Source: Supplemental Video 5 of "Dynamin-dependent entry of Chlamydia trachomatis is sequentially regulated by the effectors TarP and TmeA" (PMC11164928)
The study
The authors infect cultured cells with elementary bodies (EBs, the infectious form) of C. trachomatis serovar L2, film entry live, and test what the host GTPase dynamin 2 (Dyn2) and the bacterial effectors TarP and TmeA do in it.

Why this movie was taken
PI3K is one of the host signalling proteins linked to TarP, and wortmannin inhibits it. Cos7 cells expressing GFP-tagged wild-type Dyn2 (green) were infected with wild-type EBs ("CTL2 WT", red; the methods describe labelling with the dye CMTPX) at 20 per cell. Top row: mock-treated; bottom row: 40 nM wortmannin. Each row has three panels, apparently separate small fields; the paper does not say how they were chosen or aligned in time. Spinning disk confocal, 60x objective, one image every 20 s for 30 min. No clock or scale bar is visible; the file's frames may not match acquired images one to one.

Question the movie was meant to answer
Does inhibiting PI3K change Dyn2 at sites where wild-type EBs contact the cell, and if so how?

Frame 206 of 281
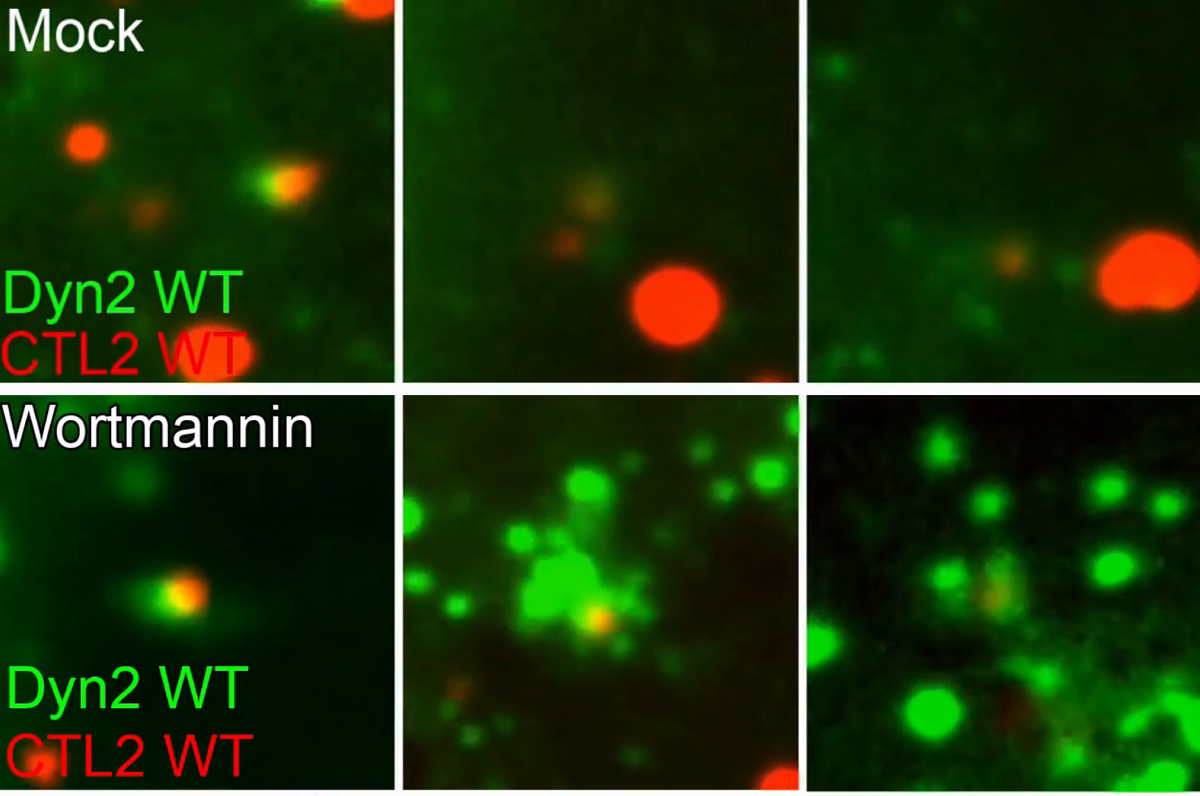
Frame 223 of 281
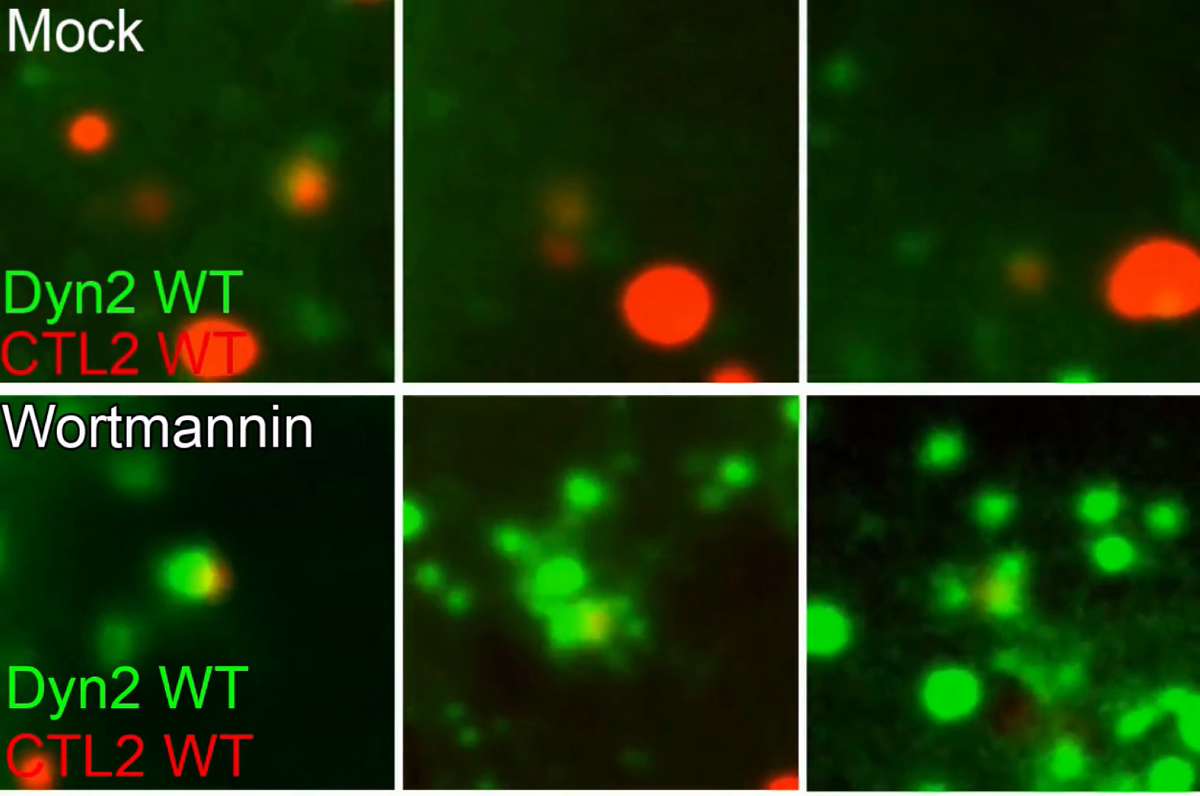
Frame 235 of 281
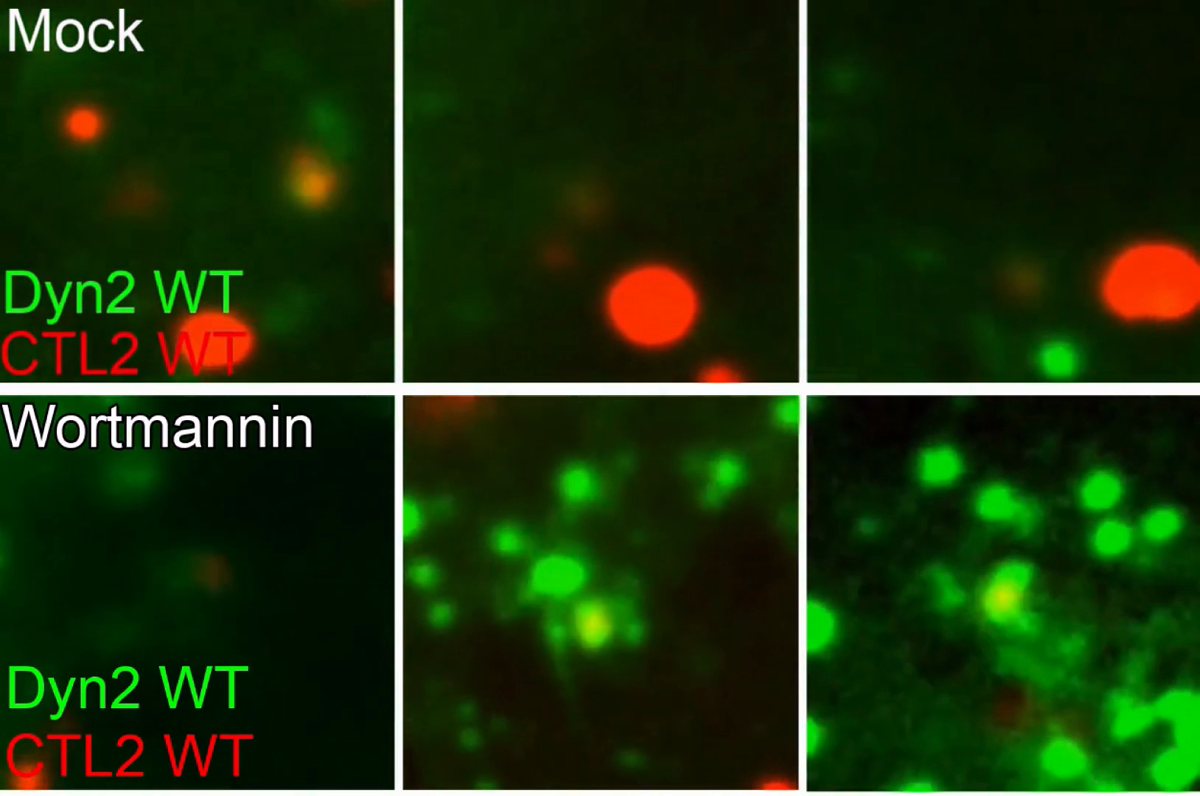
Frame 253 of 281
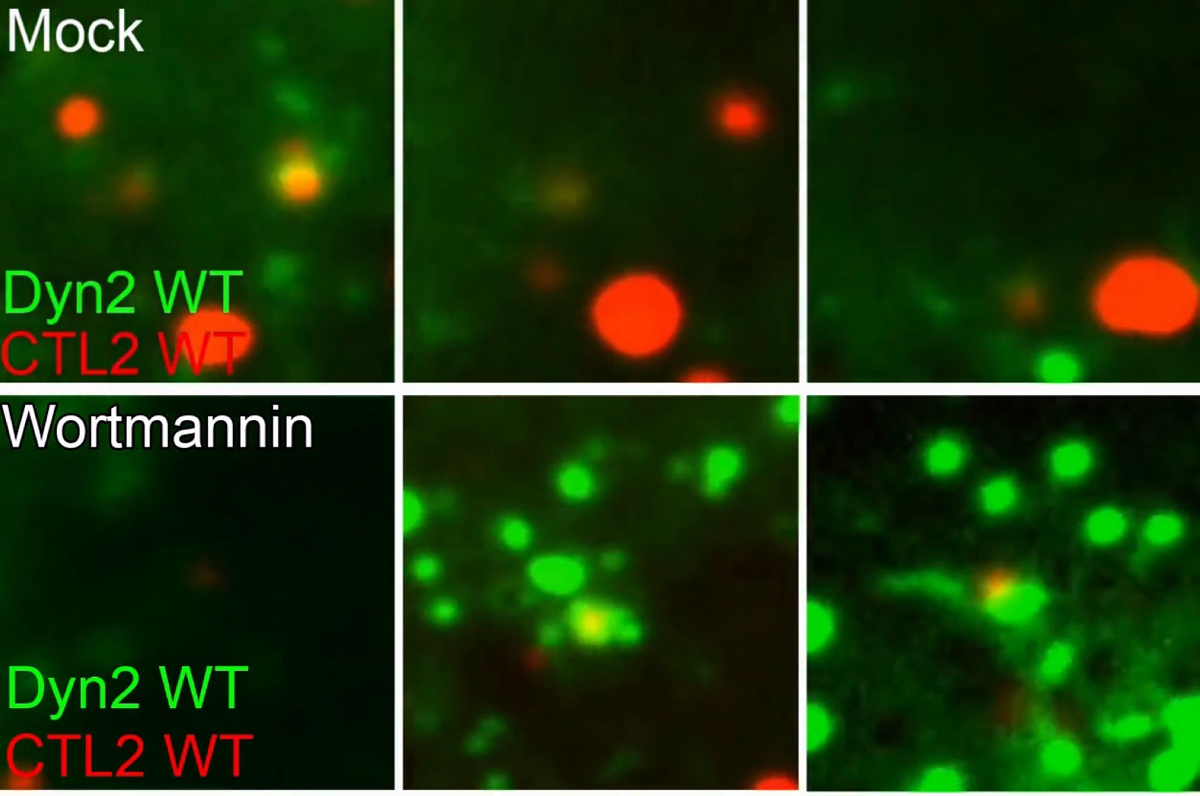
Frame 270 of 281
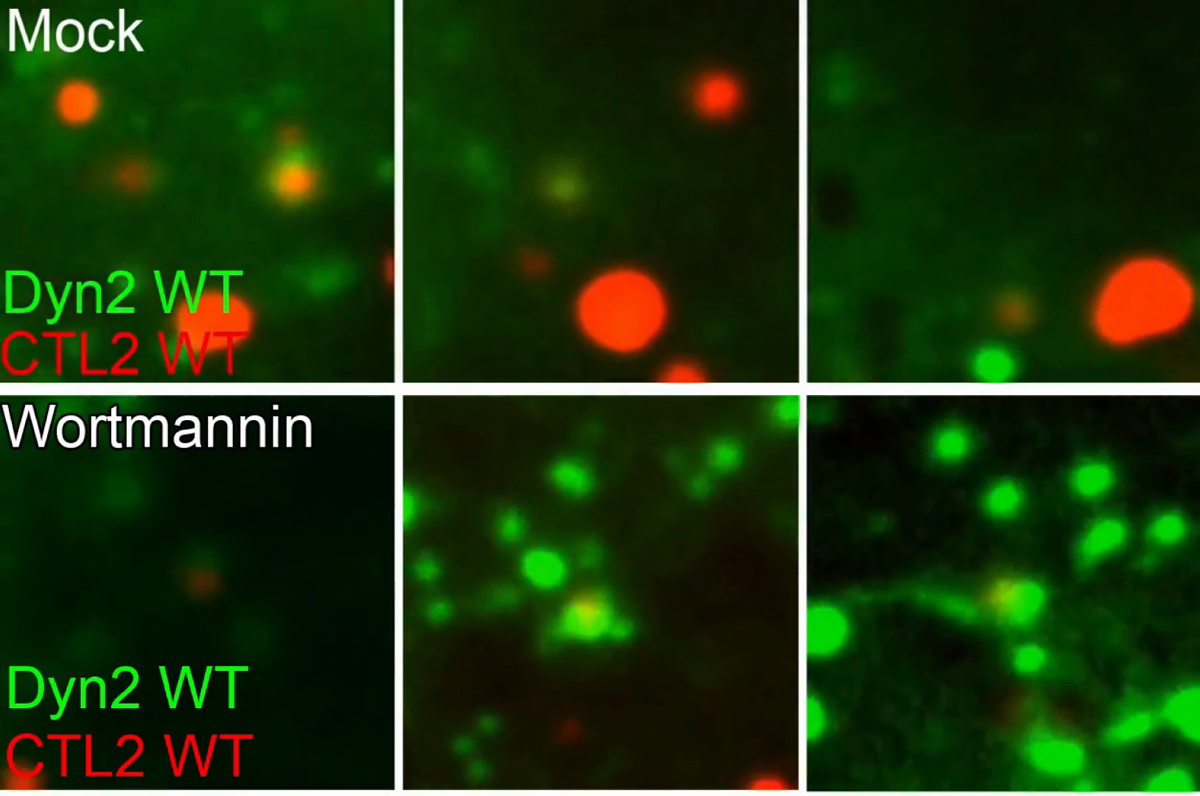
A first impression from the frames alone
The long Dyn2 strand seems to grow from a satellite cluster beside the EB rather than from the EB patch itself. Seen: a separate Dyn2 spot sits beside the EB from about frames 198-206 to 238, on the side where the strand later appears. It elongates by frame 246 and becomes a thin strand reaching a distant cluster by 270-278, while the dense patch stays on the EB's other side. This revises the notes' idea that the strand was drawn from EB-associated Dyn2. Inference: it may be a tubulating endosome or macropinosome docked at the EB, stretched between two anchor points. Known: wortmannin also inhibits Vps34, and dynamin acts in endosomal tubule fission.

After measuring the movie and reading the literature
Dynamin strand by bacterium starts from side cluster
Beside one entering Chlamydia in a drug-treated cell, a small cluster of the membrane-cutting protein dynamin 2 slowly stretches into a thread reaching a neighbouring cluster; a fainter, similar sequence occurs in an untreated cell, so the drug need not be the cause.

What cannot be tested comes first. The movie has no membrane, actin, endosome or microtubule marker, and each arm has three chosen fields. What the strand is, and whether wortmannin affects it, are open.

The described sequence is real at one site: 1 of 3 wortmannin entry events. About 89 distinct images underlie the file, and I followed those from 187 to 277. At 187-197 a shoulder extends left from the EB's Dyn2 patch. By 202-207 it is a distinct spot 37-43 px from the EB, with a dip down to 0.38 of its peak. It stays visible to 241. Its outer tip then goes from about 83 px to at least 140 px in 200 s. The space to the distant body stays near background until 257, then rises to 57 levels by 277. From 245 the dense patch lies on the EB's other side. The reader's condition for refutation, disappearance of the satellite before the strand, is not met.

Several measurements limit this. The satellite starts as a continuous shoulder of the patch, and the link between them never reaches background (24-118 levels). Tip readings are not strictly increasing after 260. The inner end merges with the patch from about 257-260. Reference spot width varies, so focus is not constant. "From a satellite" is right for the late outer growth, but the satellite may itself be shed entry-site Dyn2.

The wortmannin reading is weak. In mock field 3 (1 of 4 mock events) the patch breaks up, a satellite moves away, and a thin line points to a distant body. That line is faint and detached from its EB, so it is a parallel, not a copy. In Video 4, 0 of 6 events inspected show the sequence; an EHop-016 site shows a satellite without a strand. Line-shaped Dyn2 away from EBs occurs in wortmannin field 1 before its EB arrives and in mock panels of Videos 4 and 1.

The source paper's Fig. S2 shows line-shaped Dyn2 beside TarP-mutant EBs and winding Dyn2/actin structures, called ruffles. By inference, the strand is most likely a Dyn2/actin-rich fold or ruffle fragment stretching out. A tubulating endosome or macropinosome remains possible; a fast actin comet fits badly. Fig. 4a seems to show this field but stops before the event; Figs S4 and S5 do not show it. What is left as new is one ordered sequence at one wild-type EB, a modest variation on a known form.

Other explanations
(a) Tubulating endosome or macropinosome docked at the EB and stretched between two anchors (first reader), about 20%. For: growth ends at a discrete body; ring-like far body in mock. Against: no lumen at the satellite, no marker; advance is slow, roughly 0.2 um/min if an EB image 31-35 px wide (saturated) equals 0.4-0.5 um (scale uncertain about two-fold). A Vps34 cause is weakened by the mock parallel, not excluded. (b) Dyn2 on an actin comet, about 10%. For: Dyn2 localises to comets; Dyn2/actin lines in Fig. S2e. Against: Listeria moves 16.7 um/min; this tip is far slower and ends anchored. (c) Strand drawn from the EB patch itself, about 5%. For: shoulder continuous with the patch at 187-197, EB link never zero, inner end merged after 257. Against: the satellite persists throughout, and the outer tip grows from it. (d) Focus change or chance alignment revealing an existing fibre, about 5%. For: varying spot width and rising background, non-monotonic tip readings after 260. Against: stepwise advance and far link at background until 257.

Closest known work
Nearest: PMC11164928 (source, opened), Fig. S2b,e: line-shaped Dyn2/actin ruffles near TarP-mutant EBs. Same: elongated Dyn2 beside an EB. Differs: mutant strain, no satellite-to-strand sequence described. PMC5955597 (opened): Chlamydia entry by filopodial capture and a macropinocytosis-like route; wortmannin does not block entry; high GFP-SNX9 tubulates membrane. Differs: no Dyn2 strand in the passages read. PMC3236215 (opened): Dyn2 on actin comets; differs: fast moving tails. PMC3091875 (opened, abstract region only): dynasore blocks fission of tubular endosomes; differs: no pathogen. PMC4868309 (opened): Shigella-induced macropinosomes surround and contact the bacterial vacuole; differs: other organism, no Dyn2 strand in the passages read. Left as new: only the ordered sequence shoulder, satellite, strand, contact at one wild-type EB.

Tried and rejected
Duplicated or spliced frames: distinct images counted per panel. Automatic ridge detector for EB-free strands: finds the known rod in wortmannin field 1 but also joins neighbouring round spots, so its counts are not used. Wortmannin-specific strand: not kept, because of the mock parallel and n=1. Video 7 cannot test Dyn2. The angular-profile measure twice mistook other bright pixels for the patch or body (patch offset at 207; changing body position), so single values there are not relied on. A check failed (missing module).

